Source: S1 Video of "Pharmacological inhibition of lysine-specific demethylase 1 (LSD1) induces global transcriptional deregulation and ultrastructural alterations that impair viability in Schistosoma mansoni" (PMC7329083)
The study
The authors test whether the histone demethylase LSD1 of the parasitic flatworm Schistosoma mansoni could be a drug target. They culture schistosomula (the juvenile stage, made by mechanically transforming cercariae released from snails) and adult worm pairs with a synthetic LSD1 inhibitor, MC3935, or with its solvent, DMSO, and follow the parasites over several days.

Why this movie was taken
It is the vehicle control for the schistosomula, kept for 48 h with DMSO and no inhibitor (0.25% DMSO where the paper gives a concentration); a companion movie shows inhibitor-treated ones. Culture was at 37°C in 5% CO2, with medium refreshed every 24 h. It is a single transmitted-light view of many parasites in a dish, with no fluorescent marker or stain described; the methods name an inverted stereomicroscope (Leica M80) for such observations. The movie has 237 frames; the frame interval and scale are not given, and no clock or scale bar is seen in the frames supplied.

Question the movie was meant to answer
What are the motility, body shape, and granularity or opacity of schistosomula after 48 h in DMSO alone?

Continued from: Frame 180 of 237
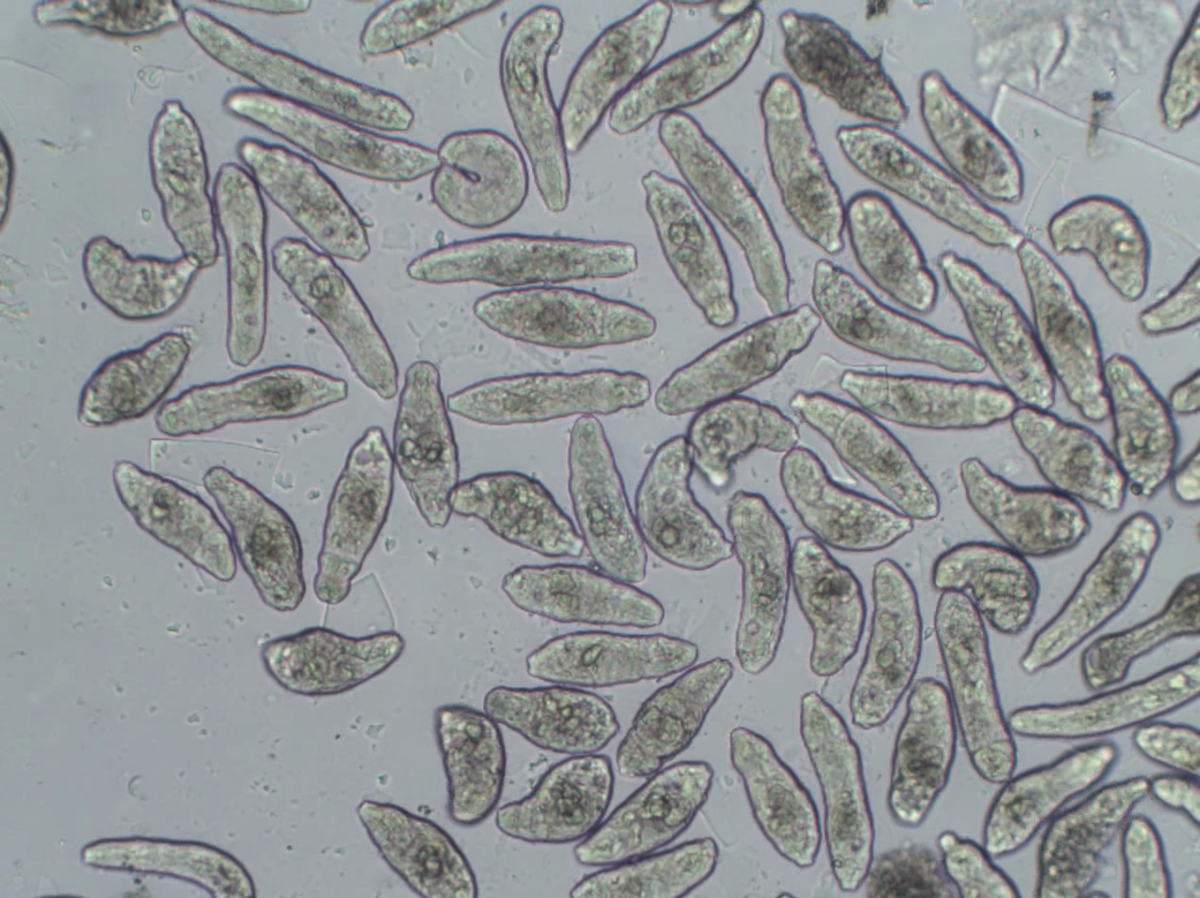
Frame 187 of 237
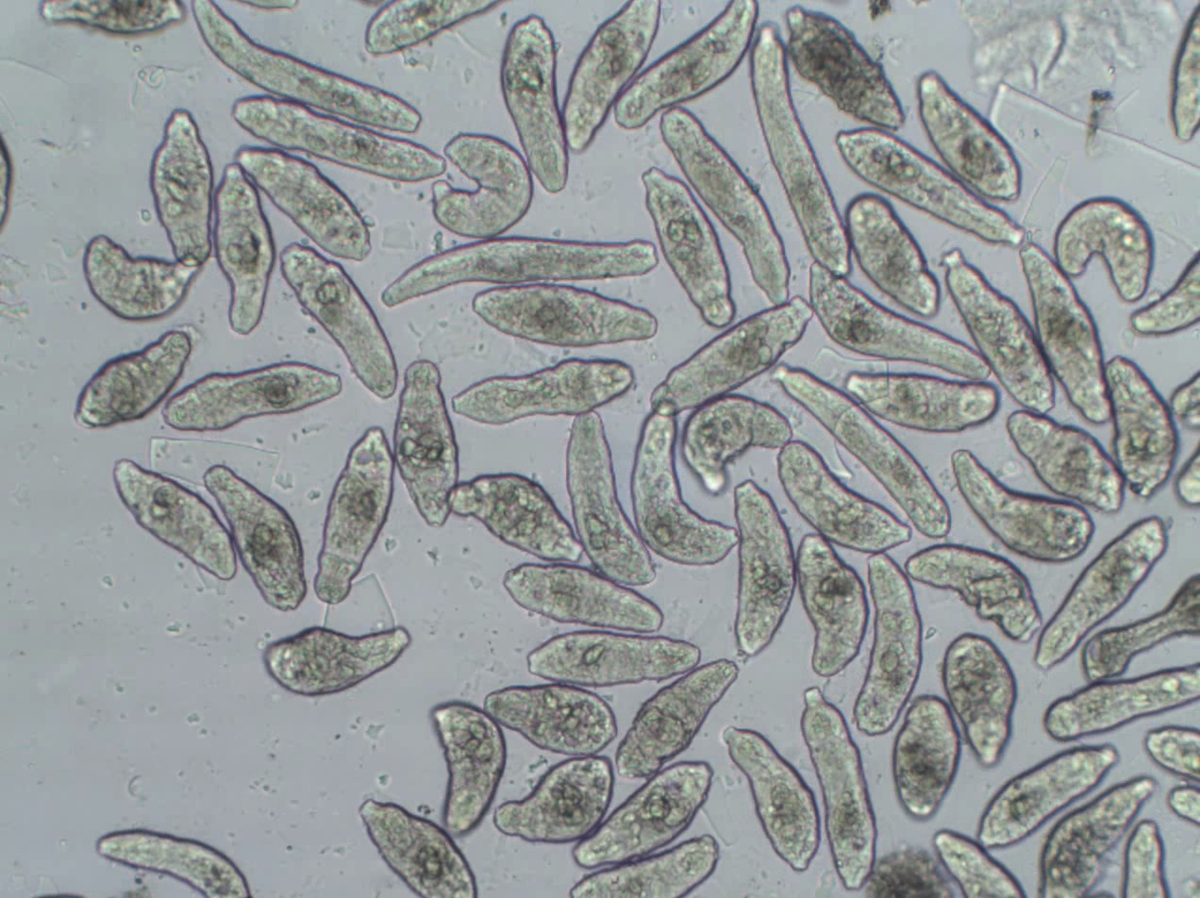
The coil near the top opens a second time: the disc-shaped worm stays closed for most of the interval, then springs open late into a C, probably as one-sided longitudinal tone drops. Its neighbour's tip stays where it was while the coil opens, so contact alone does not hold it shut.

Toward the lower right, the blunt rod reverses its recent extension. It draws in its upper end through most of the interval, increasingly fast, while a ring-like constriction sets off a pale knob at the other end, leaving an oval with dense contents; the knob then narrows to a tip. Just above, the hooked worm opens early but keeps deep creases along its inner side, probably body wall buckled by uneven shortening; whether these smooth out remains to be seen.

Near the dark upper worm, a neighbour lengthens steadily into a thin, paler taper. On the left, a slender rod shortens and its mid-body thickens. The dark worm and the constricted right-edge worm still show no clear cycle.

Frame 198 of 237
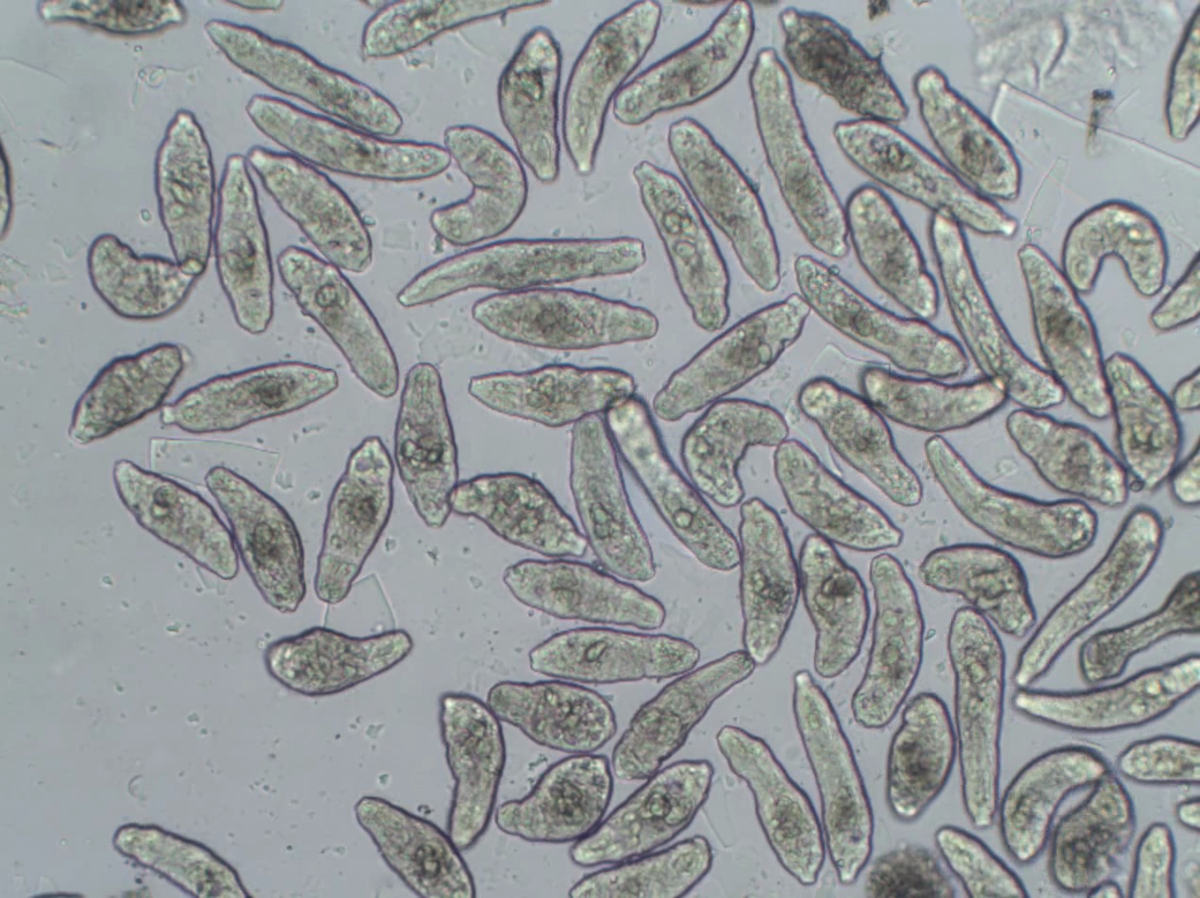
The worms' folded body wall partly recovers: the creased worm on the right draws into a compact hook and loses its deepest creases, leaving shallower ones on its inner side. This favours reversible buckling from uneven muscle shortening over a torn tegument. The coiled worm near the top keeps opening into a wider C, so its one-sided tone is still falling.

Just below it to the lower right, the plump oval that had drawn to a tip extends steadily into a long, even rod, its dense granules spreading out. In the centre, a rod holds its length almost to the end, then collapses abruptly to a stubby body with a pale rounded end, probably through a burst of longitudinal contraction. Its L-shaped neighbour straightens more gradually, after its narrow end bends sharply against another worm.

Near the bottom right, one worm curls late into a C around its neighbour. The dark upper worm and constricted right-edge worm still show no clear cycle.

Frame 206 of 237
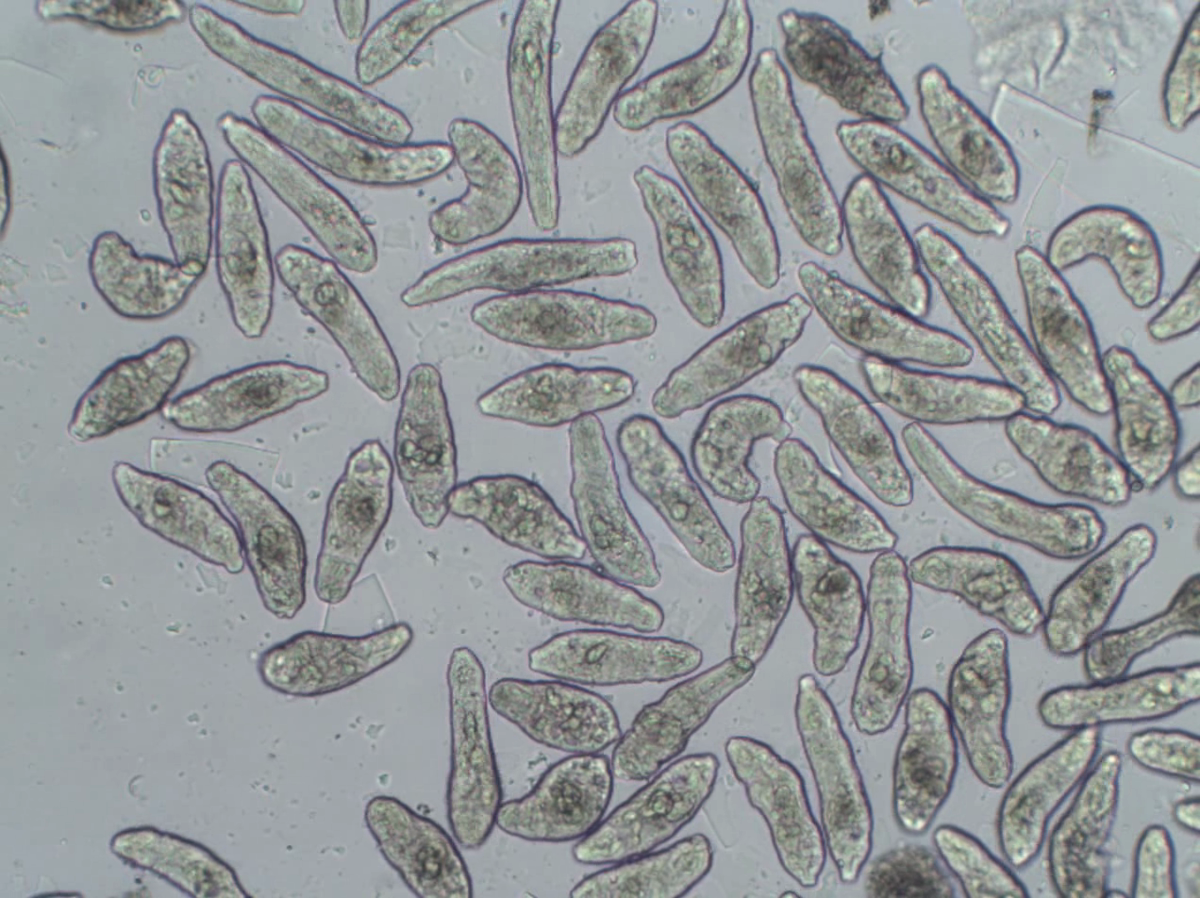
The creased body wall is smoother but not fully restored. The right-hand worm opens its hook from early in the interval and straightens progressively, probably as one-sided longitudinal tone falls, and most of its inner margin evens out, while one notch and dark fold lines inside the body remain. The recovery favours reversible buckling over a torn tegument, but what is left could also be a lasting fold.

Two of its neighbours shorten on different schedules. The slender worm beside it contracts gradually, then draws in further at the end, while a long rod below holds its length before collapsing abruptly into a coarser, granular spindle. Meanwhile, a plump worm near the top stretches progressively into a very long, thin, paler rod, and another near the bottom lengthens suddenly after holding a bend.

The stubby central worm with a pale rounded end draws in a little further, then re-extends partly, and the late C-shaped curl at the bottom right opens early, so that curl was brief. The dark upper worm and the constricted right-edge worm still show no clear cycle.

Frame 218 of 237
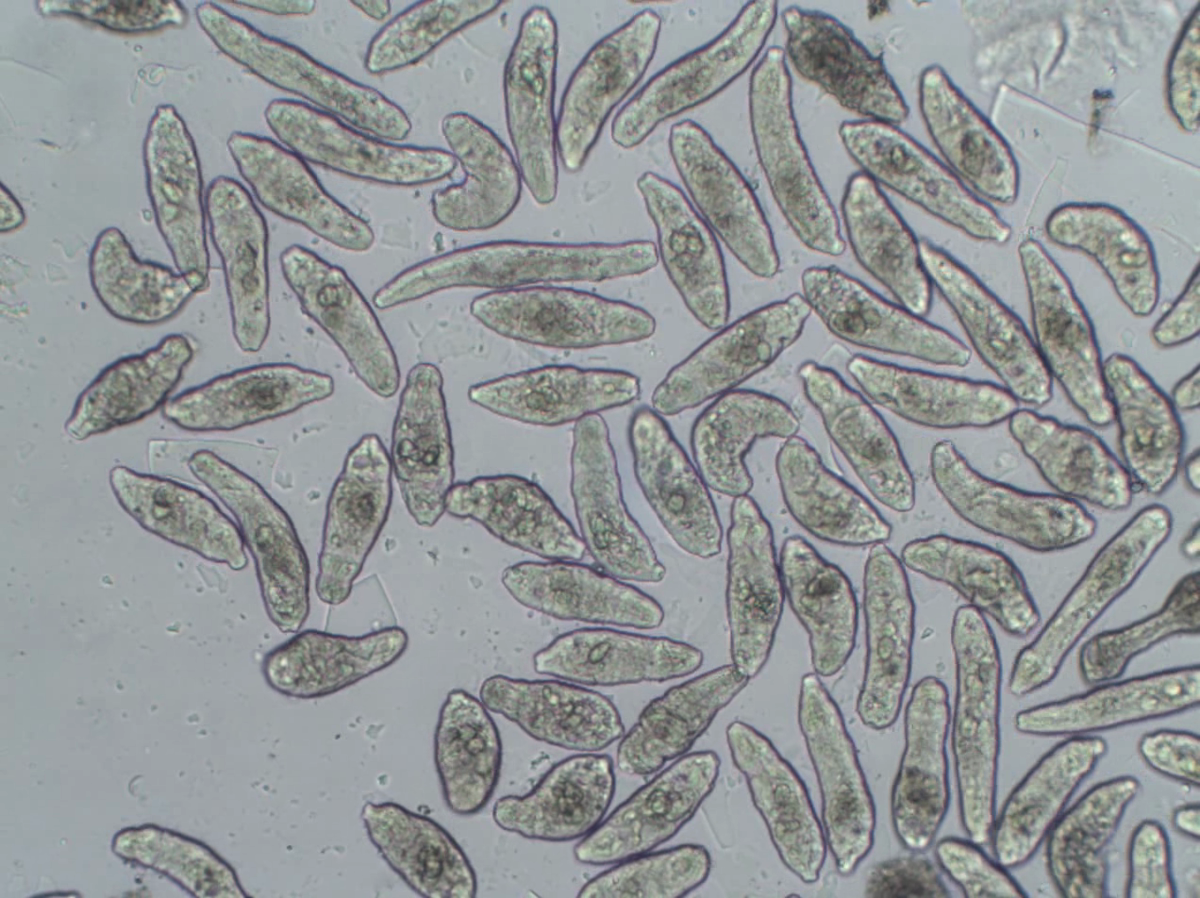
The worms are completing extensions that begin at one end, probably as circular muscle squeezes tissue into the narrow tip before the rest follows. On the right, a granular spindle first draws its lower end into a fine taper, quickly becomes a long, pale rod, then shortens slightly as the tip swells into a small knob. Just below, a stubby worm straightens first and extends abruptly late in the interval into a long, even rod, its coarse granules spreading out. Its left-hand neighbour pushes out a pale blunt end while the dense contents stay behind.

Contractions also differ in timing. At lower centre, a rod fills its broad end early while keeping a thin neck, then withdraws the neck to become an oval. On the right, a long, bent worm keeps nearly its full length until the end, when it begins to contract and loses about a sixth of it; about one frame is missing there, so this onset is not fully resolved. The very long rod near the top shortens gradually, so that stretch was reversible too.

The dark upper worm and the constricted right-edge worm still show no clear cycle.

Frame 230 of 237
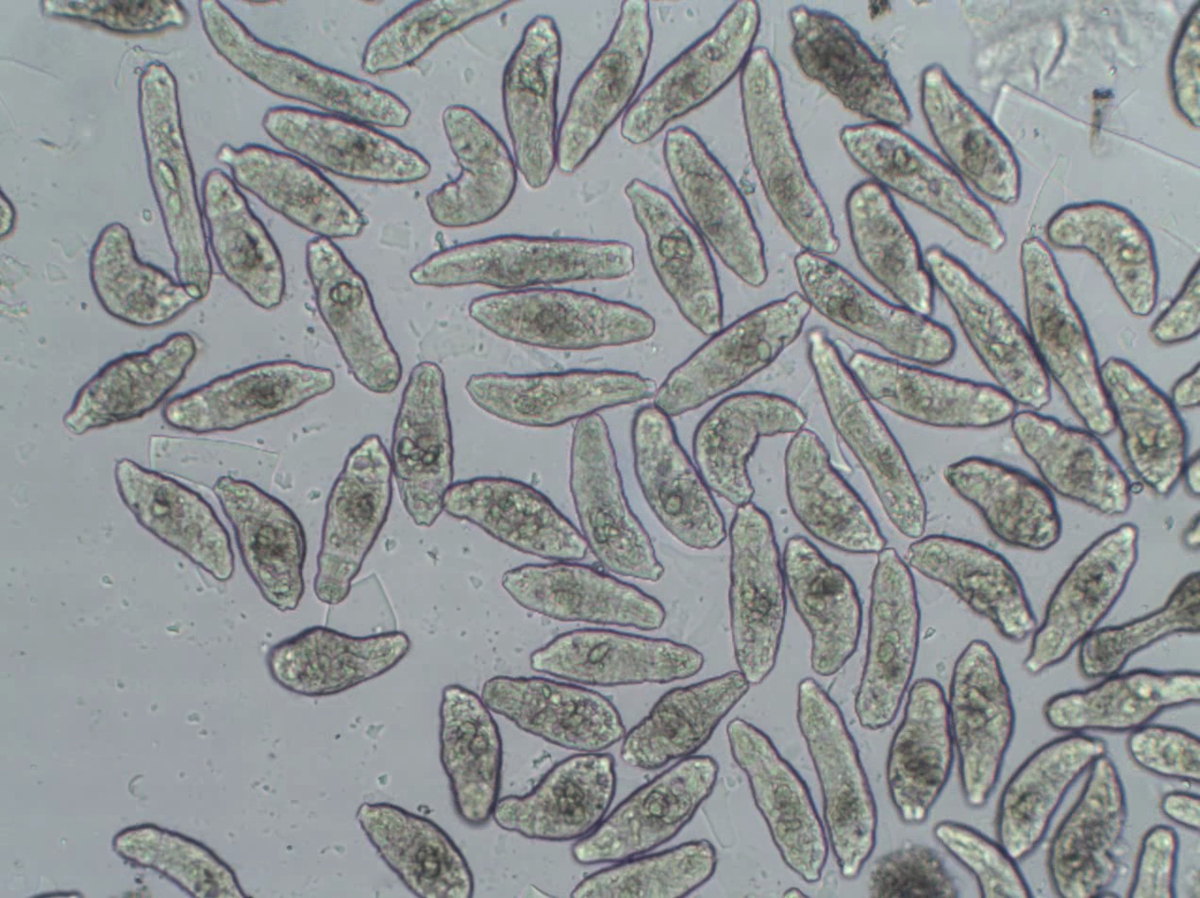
Shortening dominates on the right, and fast contraction is followed by recovery. One long rod there draws in slightly, then collapses abruptly into an oval with dark, banded contents, probably tissue and gut material bunched by longitudinal muscle. It soon pushes out a narrow tip and becomes a spindle. The rod above it shortens more gradually. Another neighbour shortens abruptly early on, creasing its inner side, then becomes a smooth, compact body while still short. So the creases can clear without re-extension, presumably as contraction evens out around the body, which again favours reversible buckling over tearing.

Elsewhere muscle works in the opposite direction: at the upper left, one worm stretches progressively into a thin, pale rod while its neighbour thickens, and a right-central worm lengthens. Near the top, another bows into a crescent and quickly straightens.

Active outlines remain continuous, so motility and flexibility persist late in the recording. The dark upper worm and constricted right-edge worm still show no clear cycle.

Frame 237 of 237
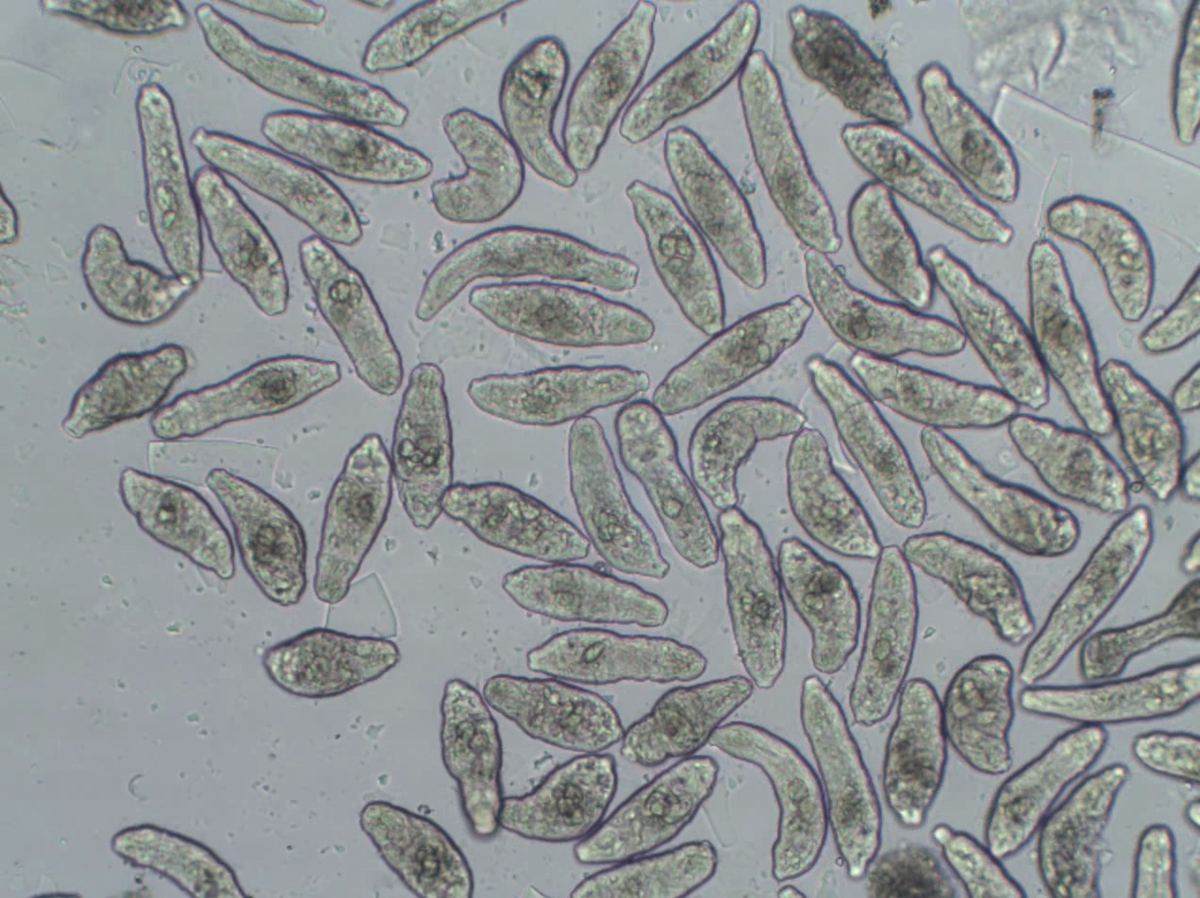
The worms end the recording still extending, shortening and bending on independent schedules. On the right, a compact, creased worm pushes out its narrow end progressively while dense granules stay in the broad end, probably because circular muscle squeezes tissue into the relaxing tip. Just below, a spindle quickly becomes a long rod, then holds that shape. A lower neighbour barely changes until the last frame, where it has folded into a shorter, creased bean, probably through uneven longitudinal contraction; two or three frames are missing before it, so how abruptly it folded cannot be judged. The same applies to a straight rod in the upper centre that appears arched only in the last frame. One worm near the bottom bends into a C from midway.

After 48 h in DMSO alone, most worms thus remain translucent and finely granular, many visibly motile, with no progressive darkening during the movie. Their flexibility and continuous outlines suggest working muscle and tegument. The dark upper worm and constricted right-edge worm never show a clear cycle, so a few unresponsive, perhaps damaged, animals belong to this control baseline.

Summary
Schistosomula move by setting body-wall muscles against nearly constant-volume tissue: circular contraction lengthens and thins the body, longitudinal contraction shortens it, and one-sided contraction bends it. Those muscle roles come from flatworm anatomy; the movie shows the shapes. No clock is given, so times are frame numbers, and a few frames are missing (about one after 13, 147 and 217, two or three after 236), which makes changes there look more abrupt.

By frame 9 several worms had changed shape, and by 17 some had reversed, showing active contraction and relaxation. From 30 to 50 one worm lost nearly half its length; by 72 another had shortened by a third and recovered most of it. From 30 to 147, worms narrowed or bent single regions, protruded and withdrew tips, and formed temporary constrictions. One worm coiled into a disc at 148–149, reopened to a C, coiled again by 180 and reopened by 187. Another creased deeply at 187; its margin was smoother by 206, but a notch and internal folds remained. Neighbours stayed unsynchronised and mostly kept their places, and shape changes continued to 237. Several translucent worms moved little, while a dark upper worm and a constricted right-edge worm showed no clear cycle.

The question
After 48 h in DMSO alone, many schistosomula remain motile, though activity is uneven (compare frames 1, 72, 129, 187 and 237). Bodies range from slender rods to ovals, hooks and coils, mostly reversibly, with continuous outlines (coiling, 147–152; creasing and recovery in one worm, 221–223). Most are translucent and finely granular, often with a denser internal patch, and none visibly darkens progressively. A few dark or fixed-shape worms belong to the baseline.

The movie answers clearly for qualitative shape, granularity and the presence of motility, but only partly for rate, since the frame interval is missing. In the companion movie, inhibitor-treated worms are dark, coarse ovals that hardly change shape, so the motility and translucency here are not lost through culture alone. Without untreated worms, the effect of DMSO itself cannot be isolated.

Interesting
1. Contents often look denser in shortened worms and paler in stretched ones (50, 72, 218), although the coil at 180 stayed pale. Opacity may therefore partly report posture and gut or gland distribution. I am fairly confident. Measuring opacity against length in the same worms, then after muscle relaxation, would test it.

2. The narrow end often protrudes first and withdraws independently (110, 129), and a protruded tip need not lead to full extension (147, 170). It may be an anterior probe under separate neuromuscular control. The behaviour is clear, but the head identity and function are uncertain. Higher magnification with muscle and nerve labelling, or confinement in soft gel, could test this.

3. Some translucent worms are nearly still while neighbours cycle, and dark worms stay fixed: the dark upper worm's length stays within about 2%, while active worms change by a third or more. This could reflect quiescence, uneven transformation injury or death. The heterogeneity is clear, its cause unknown. Longer tracking with a viability dye and a warming or touch stimulus would separate resting from damaged worms.

